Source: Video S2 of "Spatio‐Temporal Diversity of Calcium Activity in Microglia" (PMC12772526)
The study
The authors use two-photon imaging in awake mice to record calcium activity in microglia of the intact brain, and extract calcium events with AQuA, an event-based method that does not need hand-drawn regions of interest.

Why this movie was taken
It is part of the basic description, without drug treatment. It shows the same recording as Video S1 after AQuA processing. The mouse is Iba1-GCaMP6 (calcium indicator GCaMP6 only in microglia, brighter when calcium rises), imaged through a cranial window over the left primary motor cortex; the 10 min length fits imaging 30-60 min after window surgery. Grey is raw GCaMP6 fluorescence; coloured patches are detected events. Colours appear to tell events apart, not to show intensity. The analysed microglia lies near the centre, its soma the large central body. Five planes 3 µm apart appear flattened into one image. One frame per 2 s, clock min:s, 00:00 to 10:00. Acquired at 0.25 µm/pixel; no scale bar, and scaling of this file is not stated.

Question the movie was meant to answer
Where and when do calcium events occur within a single microglia, and how do they differ in size and duration?

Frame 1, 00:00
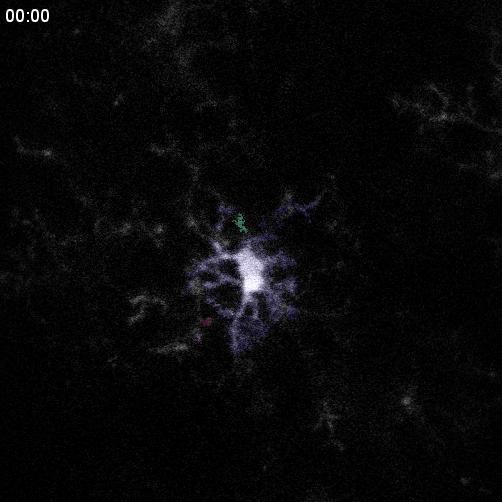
The system is a single microglia, the brain's resident immune cell, in the motor cortex of an awake mouse. Its soma carries branching processes that, as other work shows, constantly extend and retract to sample the surrounding tissue. Receptors on them, including P2Y receptors for ATP and ADP, can raise calcium by IP3-driven release from the endoplasmic reticulum and by entry across the membrane. Such rises can stay in one branch or spread through the cell, and this recording asks where they occur, how far they reach and how long they last.

At the start, the cell is already in a widespread calcium event: one detected patch takes in the soma and most of its arbor, out to some distal branches. Its onset precedes the recording, so its origin and full duration are unknown. A few tiny separate events sit among the outer processes, suggesting that small domains can signal independently; their connecting branches are probably too thin or too dim to resolve. The soma's brightness alone does not prove higher calcium, since it is thicker and holds more GCaMP6. Recent window surgery could have raised extracellular ATP and primed this activity, but the frame cannot show that. Neighbouring microglia show faint processes without marked events, perhaps because only the central cell was analysed.

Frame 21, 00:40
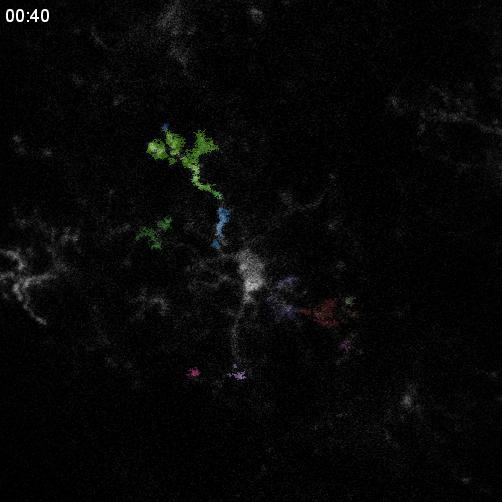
The microglia switches from one shared calcium event to many local ones. Over about 35 s the soma and arbor dim and the large event shrinks to a remnant on one side branch. The soma's fall in GCaMP6 shows that part of its initial brightness was indeed calcium; SERCA and plasma-membrane pumps probably cleared it. The decline is not smooth: from about 00:08 to 00:20 several branches brighten again while the soma's fall pauses.

A distal branch is active by 00:04, while the soma is still high. It rises about 2 s before the stem behind it and 4 s before the branch base, which suggests inward spread, perhaps by IP3-driven release passed along the process, although these steps are close to the 2 s sampling. Its event lasts over 30 s, grows across the tip branches and then extends toward the soma. By 00:40 the next proximal segment has its own event, although the soma keeps falling. Separate local triggers would look similar. Another event now adjoins the remnant, farther out, while smaller ones come and go.

A neighbouring microglia brightens by 00:34 without being marked, supporting the idea that only the central cell was analysed.

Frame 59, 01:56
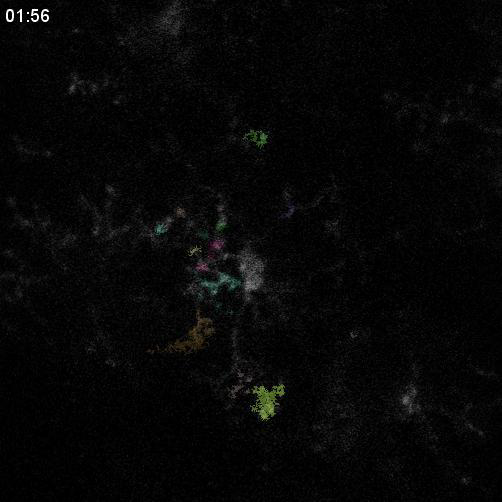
The microglia keeps its calcium signals mainly in its processes, and the inward spread barely registers in the soma. By 00:52 the proximal segment has strengthened and reached the base of its branch. GCaMP6 in the soma lifts by about a fifth at 00:52-00:56, with no detected event, then sinks well below that level by 01:40. Probably the soma's larger volume dilutes and buffers the incoming calcium, or IP3 is too low there to sustain release. The proximal event is gone by 01:06, whereas the distal one lasts until about 01:18, more than 70 s in all. On the opposite side, the outer event outlives its neighbour, grows along its branch and fades by 01:18, lasting about 40 s.

Sites then change: a lower process tip stays active from 01:30 through 01:56, while at 01:56 many small events cluster on processes along one side of the soma, absent at 01:44. The soma begins to brighten with them, which favours one weak shared rise detected in pieces, although a local trigger such as ATP acting on several processes is possible.

The upper peripheral events adjoin a brightening process of a neighbouring microglia, so they may belong to that cell.

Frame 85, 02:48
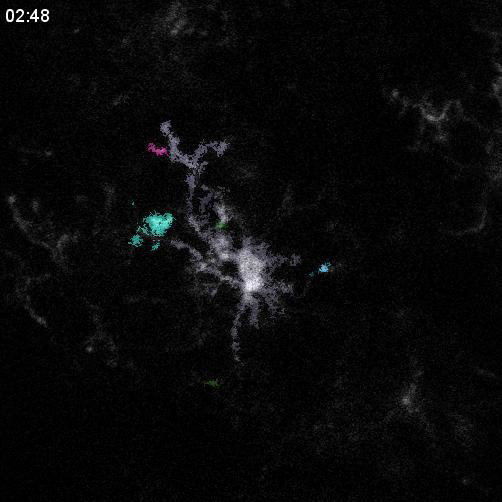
The microglia now passes from a weak, patchy rise to its second widespread calcium event, which apparently starts far from the soma. GCaMP6 in the soma, branch bases, loop and lower side branch had all stepped up within about 6 s of 01:54, the soma by roughly 40%. This near-simultaneous onset favours one weak shared rise, probably below the detection threshold in the soma. Its parts then fall unequally: some spots vanish within about 20 s, while the lower side branch stays active past 02:40.

A thin upper process brightens from 02:22, first at its tip and then along its stem. By 02:40 its distal part carries a new event while the soma is unmarked; the branch base rises near 02:42, the soma about 4 s later, and by 02:48 what appears to be the same event fills the soma and many branches. The soma is therefore not a fixed barrier. Inward spread probably crossed a threshold for regenerative IP3-receptor release, though a trigger reaching the whole cell just after the tip is possible.

The lower side branch is left out, perhaps because its stores or receptors had not recovered. Neighbouring microglia change differently, some brightening and one dimming, which argues against a uniform tissue-wide trigger or focus shift.

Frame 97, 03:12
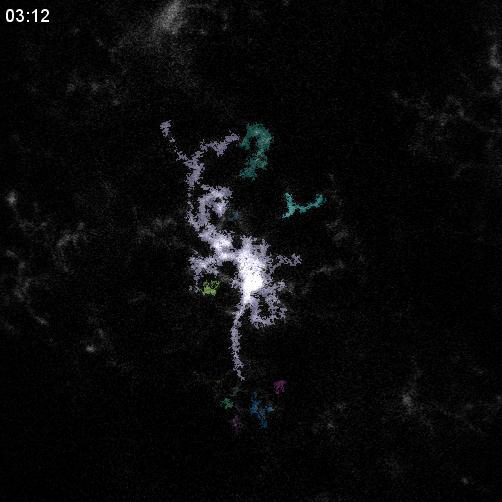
The microglia builds its second widespread event to a high level and then holds it, so the response is a fast rise followed by sustained calcium. GCaMP6 in the soma and thick proximal branches climbs steeply until about 02:56 and remains very high at 03:12, although display saturation may hide the peak. Such a plateau probably needs continued supply, perhaps store-operated entry after the endoplasmic reticulum releases calcium, while pumps clear it.

The event's edges change unequally. It reaches farther down the lower process, while the upper tip thins and one side process drops out by 03:04. This suggests that thin branches recover on their own while the soma stays high.

Independent local events persist: the large side patch fades by 03:08, new ones appear above and around the lower tips, and a right-hand process is active from 02:52 to 03:04 and again at 03:12. That repeat implies quick local recovery. Some outer events could belong to other microglia. A neighbour dims meanwhile, again suggesting no shared tissue-wide response.

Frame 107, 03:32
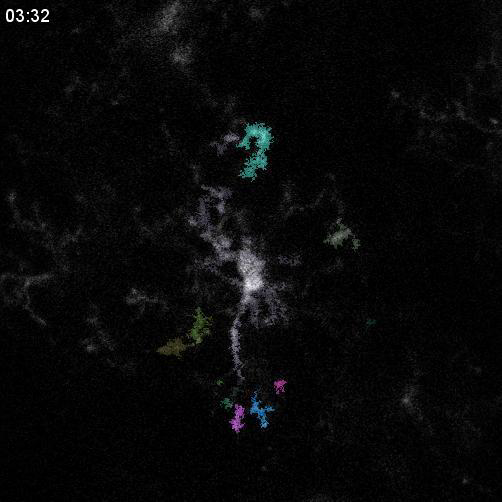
The microglia now ends its plateau and clears calcium from the soma and main arbor, while its periphery keeps signalling. GCaMP6 in the soma stays high until about 03:22, roughly 25 s after its steep rise ended, then falls clearly by 03:32, when the widespread event is dim but still detected. The thin upper process, where this event apparently began, fades first, from 03:16. Its earlier start may explain this, or its high surface-to-volume ratio may let pumps clear it faster; a dim, thin branch also drops below detection sooner.

The local events follow their own clocks. The event above the arbor strengthens until about 03:26, and the adjoining branch tip stays bright while the stretch behind it fades, perhaps sharing a local trigger. The lower tips also brighten as the soma falls, whereas the right-hand process peaks near 03:16 and is unmarked by 03:32. New events then appear on the lower side and farther right, so falling calcium in the soma does not silence the periphery, though some outer patches may belong to neighbours.

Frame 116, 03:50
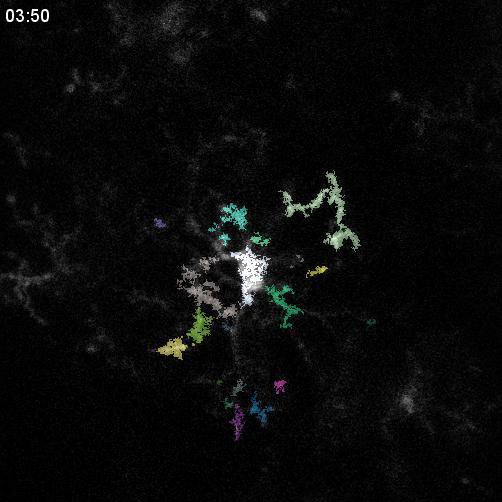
The microglia starts a new rise in the soma just as the widespread event ends, and several nearby compartments rise with it. As the main arbor dims, the lower side branch brightens from about 03:32 and a looped process beside the soma activates by 03:36. The soma follows by 03:40-03:44 and brightens by about 40-50% through 03:50, along with a lower-right branch and a patch above. The order fits inward spread through the loop, though separate triggers are possible. These parts are marked as separate events, but their onsets within about 15 s suggest a partly shared rise.

The spread is incomplete: the distal upper process stays low, and the long lower process loses its mark with no clear new rise, so a soma rise does not automatically invade the arbor. Perhaps branches used in the last event still have depleted stores or desensitised IP3 receptors, whereas the soma recovered within seconds.

Elsewhere, the right-hand event extends along its branching process within about 8 s, suggesting regenerative release. The upper event ends by 03:44, and the lower tips weaken but persist.

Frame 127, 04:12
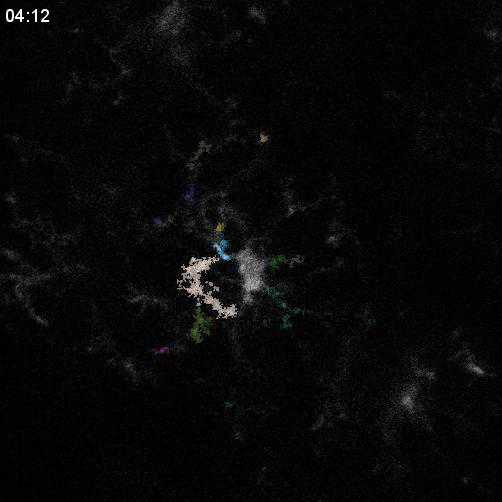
The microglia clears its soma event while the neighbouring loop holds on to its calcium, so these adjoining compartments recover at different rates. GCaMP6 in the soma stays high until about 04:00 and then falls by roughly a third through 04:12, making this soma-centred event roughly half a minute long. The loop, active since 03:36, peaks near 03:56 and has lost only about a fifth by 04:12. A raised loop is therefore not enough to hold the soma up, perhaps because the soma is refractory, with desensitised IP3 receptors or depleted stores. Thin processes usually empty fast, so continued local IP3 production or calcium entry probably sustains the loop.

The periphery mostly quiets, but not in step: the upper patch fades from 03:54, the lower-right branch weakens after about 04:02, and the right-hand process is unmarked by 04:12. The lower tips have nearly all gone silent too. Meanwhile, a short process beside the soma gains a stronger mark, and small events appear from 04:04 along the upper arbor, where the second widespread event apparently began. So far they remain local.

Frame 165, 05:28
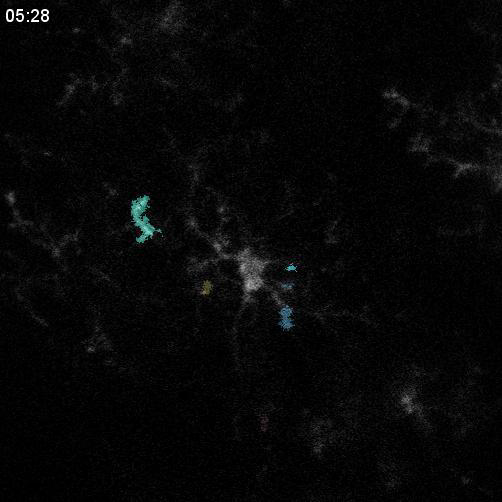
The microglia settles into a quieter state after one small rebound, and calcium then stays in a few separate processes. The loop pulses at about 04:14, the branch base and soma rise about 2 s later, the soma by roughly a quarter until about 04:22, and the upper branch follows. No soma event is detected, so this was probably a weak spread that did not become regenerative; at 2 s sampling a shared trigger fits as well. The loop is unmarked by 04:38, the upper branch fades by 04:50, and the soma sinks to a low level by about 05:10.

Farther out, an upper process tip carries its own event from about 04:30 to 05:06, yet the soma falls throughout. Signalling in the tip region where the second widespread event apparently began is therefore not sufficient to recruit the whole cell. Probably too little IP3 reaches the soma, or stores and receptors there have not recovered.

A lateral patch activates from about 04:52 and persists at 05:28 with nearly the same extent after 05:16, suggesting local calcium entry or release rather than a travelling wave. Its link to this cell is unclear. Small events appear near the former loop and on the lower-right branch, and GCaMP6 in the soma begins to creep up from about 05:20. Neighbouring microglia brighten and dim at different times, again suggesting separate local triggers.

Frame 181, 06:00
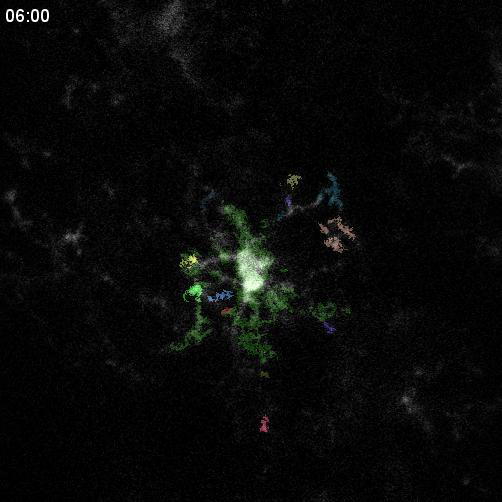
The microglia leaves its quiet state and launches a third widespread calcium event, which builds in two steps. GCaMP6 in the soma climbs from about 05:30 to a first step at 05:44, roughly 50% above its 05:20 level, while no soma event is yet detected. Over the same seconds an upper branch flares and fades, a process on the lower-right side brightens, and an event grows outward along an upper side process from 05:34. The lateral patch ends by about 05:40, after some 45 s.

The loop and lower side branch then jump at 05:46, and by 05:50 one new event marks several separate lower and lateral processes. From 05:54 it includes the soma and an upper branch, and GCaMP6 there rises further by 06:00. The soma's early rise means that this event need not have started in the processes. Several branch inputs may have raised the soma together until IP3-receptor release there became regenerative, which its long interval without an event may have favoured. A shared ATP signal reaching several sites could also explain the scattered start.

The upper side process fades as the soma rises, remaining a separate domain. A lower neighbouring microglia brightens by 05:38 but dims by 05:50, so the rise is not synchronous across cells.

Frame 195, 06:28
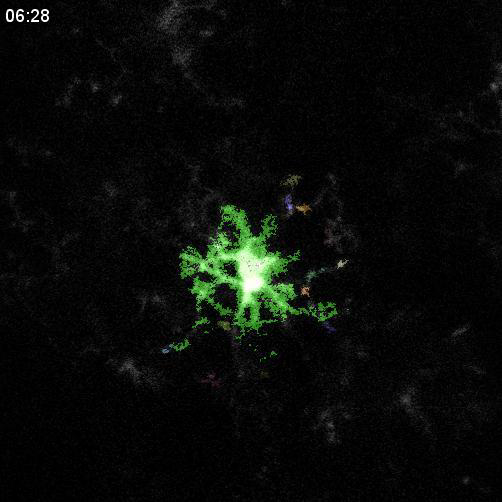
The microglia carries its third widespread event into a second, stronger phase, and the calcium shifts from the outer branches toward the centre. GCaMP6 in the soma changes little until 06:10, then climbs from 06:14, and the proximal processes fill in and are strongest at 06:28, although saturation may hide the soma's peak. This build-up is slower than in the second event. Store release probably recruits more of the arbor in steps, perhaps with store-operated entry adding to it.

The lower and lower-lateral branches, among the first to activate, break up distally from 06:18 while the soma rises. As in the second event, early-active branches recover first, which fits faster clearance or receptor desensitisation there.

Local domains remain separate: the upper side process goes silent by 06:10, and the patch beyond it peaks then and fades. A thin process opposite activates from about 06:14 and its tip brightens by 06:28, while the broken lower-lateral branch gains its own tip event at 06:24.

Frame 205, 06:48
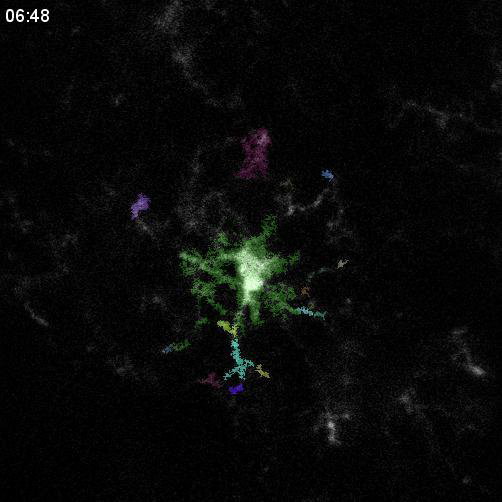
The microglia clears its third widespread event while branches that recovered early signal again. GCaMP6 in the soma starts to fall around 06:34 and declines steadily through 06:48, almost a minute after this event began, although the event is still detected. The main upper branch empties first and is unmarked by 06:42, again consistent with faster clearance in thin processes.

The lower process, which had broken up from about 06:18, gains a new event in its branched tip by 06:34. At first it is weak; at 06:46-06:48 GCaMP6 jumps along the tip and the more proximal segment together, too fast to show a direction, yet the soma keeps falling. A regenerative release running along the process or one shared trigger could do this. The lower-right branch likewise loses the shared event and reactivates from 06:42. Both therefore recover within seconds to tens of seconds, so refractoriness is probably set locally by stores and IP3 receptors.

Neighbouring tips differ: one peaks near 06:38 and fades as another strengthens. New upper peripheral events may belong to other microglia.

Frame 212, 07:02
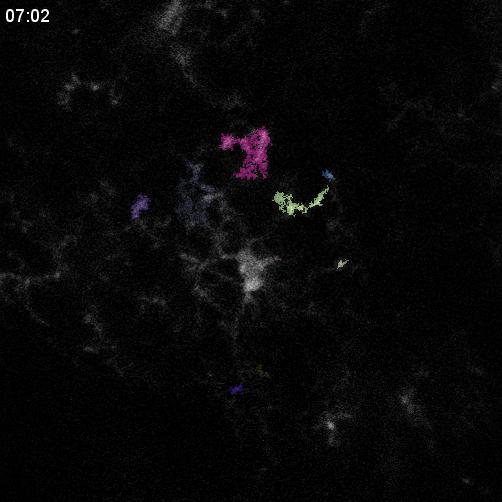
The microglia ends its third widespread event, just over a minute after it began, and its calcium activity moves to the upper periphery. GCaMP6 in the soma and proximal arbor keeps falling, and by 06:58 only a side-branch remnant is marked. Losing the mark may exaggerate the final drop.

The lower process, still strong at 06:52, weakens sharply by 06:56 and is unmarked by 06:58, after roughly 20 s. Its more proximal segment loses its mark more slowly, by 07:02. This strong pulse next to the soma therefore never re-excited it, probably because the soma's stores or IP3 receptors were still recovering, or because the signal was too small.

Meanwhile, a curved upper process, already faintly bright, is marked by 06:56 and strengthens through 07:02. The patch above also brightens and gains a side extension, and a weak, diffuse event appears on the other upper side. A shared local trigger such as ATP is possible, but an upper-lateral tip fades meanwhile, and some of these domains may belong to neighbouring microglia.

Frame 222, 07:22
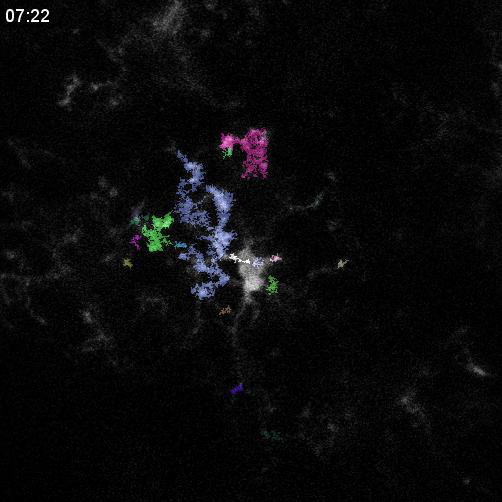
The microglia now produces an event of intermediate size, marked along one side of its arbor, and the soma joins it weakly. The upper event noted at 07:02 strengthens, reaches the base of its branch by 07:08 and by 07:16 includes side branches next to the soma; it persists at 07:22. GCaMP6 in the soma had been falling, but it turns up at about 07:08 and gains roughly 40% by 07:22, although its body stays unmarked apart from small events on its upper part.

The upper stem starts to brighten at about 07:04 and the branch base and soma at about 07:08, then all reach half their rise within some 4 s of one another. Inward spread by IP3-receptor release is possible, but a near-simultaneous trigger fits equally well. The soma's weak response probably reflects partial recovery of its stores or IP3 receptors only seconds after the third event, or dilution of incoming calcium.

A lateral domain activates separately by 07:12 and strengthens. The curved upper process meanwhile fades and the patch above it persists almost unchanged, which weakens the idea of a shared trigger across the upper periphery.

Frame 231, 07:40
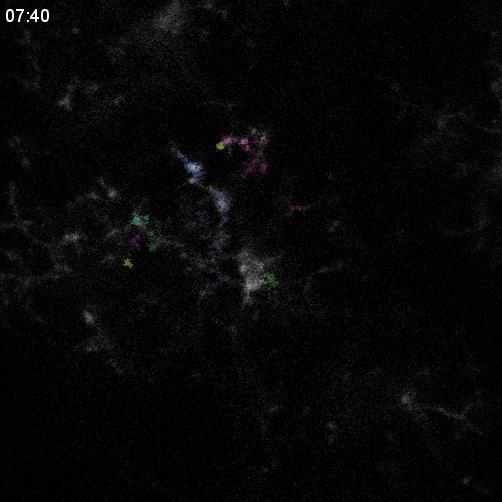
The microglia ends its intermediate event, and calcium now withdraws outward from the soma along the branch. GCaMP6 in the soma is at the top of its partial rise until about 07:24, then falls quickly to below its level before the event by 07:40. The small event bridging to it is gone by 07:28 and only the small patch beside it stays marked. The soma's response therefore lasted only about 20 s and never became a strong or detected soma-wide event, consistent with partly refractory IP3 receptors or simple dilution there.

From about 07:32 the side branches and branch base fade, yet by 07:40 the distal tip and outer bend remain brightest, nearly 40 s after onset. This weakens the earlier pattern that thin branches recover first. IP3 production or calcium entry probably persists at the outer end.

The lateral domain fades as an adjoining spot strengthens, and the upper patch weakens but persists. Processes of a neighbouring microglia brighten meanwhile, so the decline is not uniform across the tissue.

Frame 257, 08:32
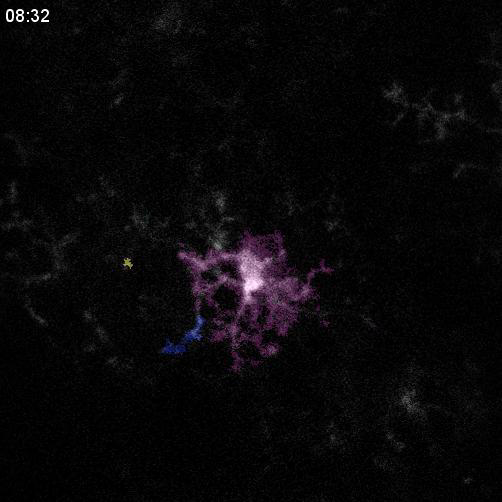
The microglia quiets after one small pulse, then launches a fourth widespread event, and this one appears to build from the centre. The intermediate event is unmarked by 07:48. At about 07:50 the soma, branch base and neighbouring processes brighten together, the soma by roughly a third, and subside by about 08:04; only a small event at the branch base is detected. A lateral spot fades more slowly.

From 08:20 GCaMP6 rises almost together in the soma and surrounding proximal processes, and by 08:32 one event fills them. A lower-lateral branch brightens slightly from about 08:14, and a thin upper-lateral process is active from then, but neither shows continuous spread to the soma. IP3 was probably generated near the soma, or many weak inputs summed there.

The soma was bright at 08:24 but still unmarked, so marking can lag the real rise; process-before-soma orders are less certain where they rest on marks.

The recently active upper branch stays outside the event, consistent with local refractoriness, although its base brightens weakly. A lower-lateral tip has a separate event adjoining the main one, perhaps outward spread or an independent trigger.

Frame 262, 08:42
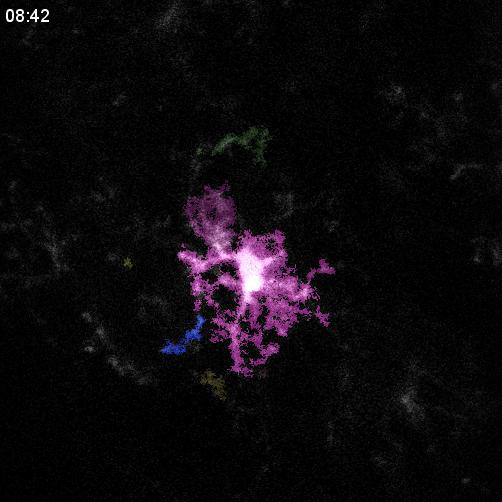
The microglia drives its fourth widespread event outward from the centre and recruits the upper branch that had stayed out of it. GCaMP6 climbs in the soma and proximal processes through 08:42, although display saturation may hide the soma's peak. The event enters the base of the upper branch at 08:34 and its mark reaches the distal part by about 08:38. During the second widespread event this limb appeared to carry calcium inward, so it can probably conduct both ways, as expected if IP3 and calcium together trigger neighbouring IP3 receptors. The distal part stays dim, perhaps because its stores are only partly refilled.

The refractoriness suggested at 08:32 was therefore at most partial; a simple delay in spread explains the branch's late entry equally well.

The lower-lateral tip strengthens alongside the main event. By 08:42, a curved upper process, faintly visible beforehand, and a patch beyond the lower tips gain separate events, perhaps in other cells. Neighbouring microglia dim meanwhile, arguing against a uniform tissue-wide rise.

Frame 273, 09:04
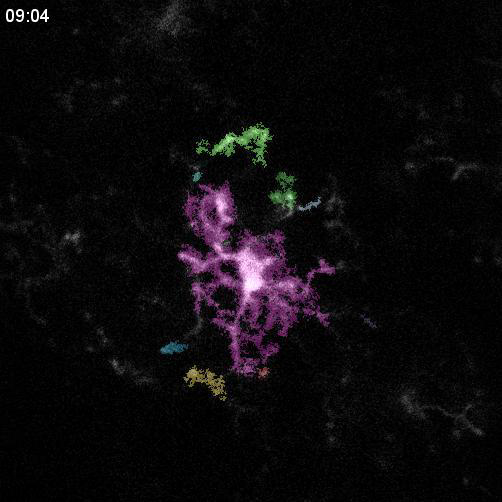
The microglia completes its fourth widespread event and begins clearing it, with the late-recruited upper branch lagging behind the soma. GCaMP6 in this branch rises strongly from 08:42 to about 08:50, including its distal part, so my suggestion of half-refilled stores now looks unlikely; delayed outward spread fits better. The soma remains near saturation until about 08:52 and then falls steadily, as do most proximal processes, while one upper-branch segment is still bright at 09:04. Probably release there simply started later, or IP3 production or calcium entry continues locally.

The lower-lateral tip fades from about 08:50, loses its mark by 09:00, and has a new event at its outer end by 09:04. A thin unmarked process now visibly links it toward the arbor, supporting its membership of this cell and quick local recovery.

The curved upper process keeps strengthening as the soma falls, and a patch on the other upper side and an adjoining thin process activate from about 08:50. These peripheral domains keep separate timing, though some may belong to neighbouring microglia.

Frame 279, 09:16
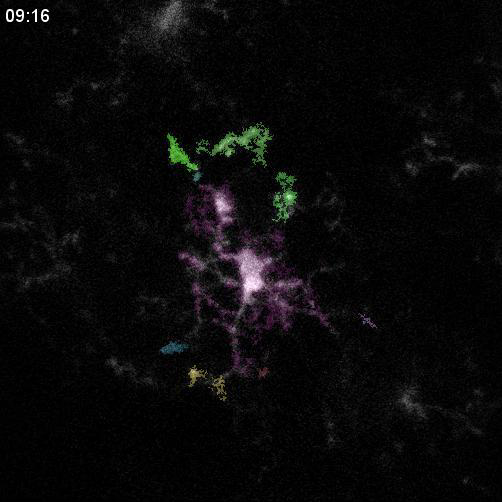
The microglia keeps clearing its fourth widespread event unevenly, and a process beyond the late-recruited upper branch is only now activating. GCaMP6 in the soma falls until about 09:08 and then holds at a lower level, while the fine processes keep emptying. By 09:16, almost a minute after the rise began, the event is patchy, with one side process already lost from it by 09:12. One upper-branch segment has not declined at all since about 08:50 and is highest near 09:14, even though its base has been falling. Calcium left over from the first rise cannot easily explain this, so release or entry probably continues in that segment.

A small spot just past the upper branch peaks around 09:06, and the process beyond it then strengthens until about 09:14. This order suggests a delayed outward relay through IP3 receptors, though a separate trigger or another cell's process could explain it.

The lower-lateral tip peaks near 09:08 and fades, while the patch on the other upper side strengthens and extends toward the soma from 09:10. The curved upper process slowly weakens, so the peripheral domains still keep separate timing.

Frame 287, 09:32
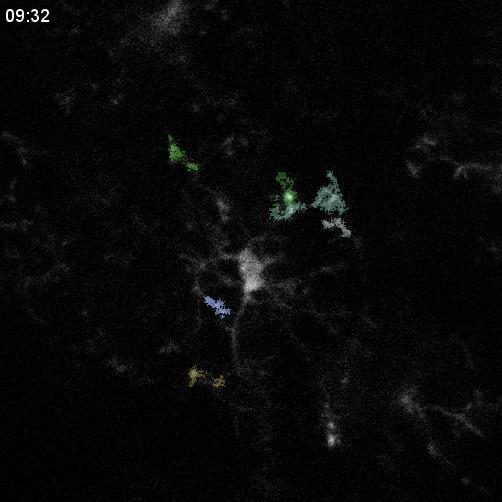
The microglia ends its fourth widespread event, about a minute after its rise was first seen, and its calcium activity returns to separate local domains. The event is still marked at 09:18 and unmarked by 09:22. GCaMP6 in the soma falls until about 09:24 and then pauses, still raised, to 09:32, while the late-recruited upper branch drops quickly from 09:18 once its plateau ends. Pumps are probably still clearing calcium in both.

A small domain beside the lower process, within territory the shared event had occupied, activates by 09:30 and strengthens, again suggesting local recovery within seconds.

On the upper side, the patch has been active for some 30 s when the thin process leading away from it and the branches beyond brighten within about 4 s of each other, from 09:22-09:24. They strengthen while the patch weakens. A rapid relay from the patch, perhaps through IP3 receptors, is possible, but no order along the process is resolved, so a shared trigger fits as well, and this domain may belong to another microglia. The curved upper process loses its event by 09:30, the lower-lateral tip goes silent, and a neighbouring process brightens, so timing remains local.

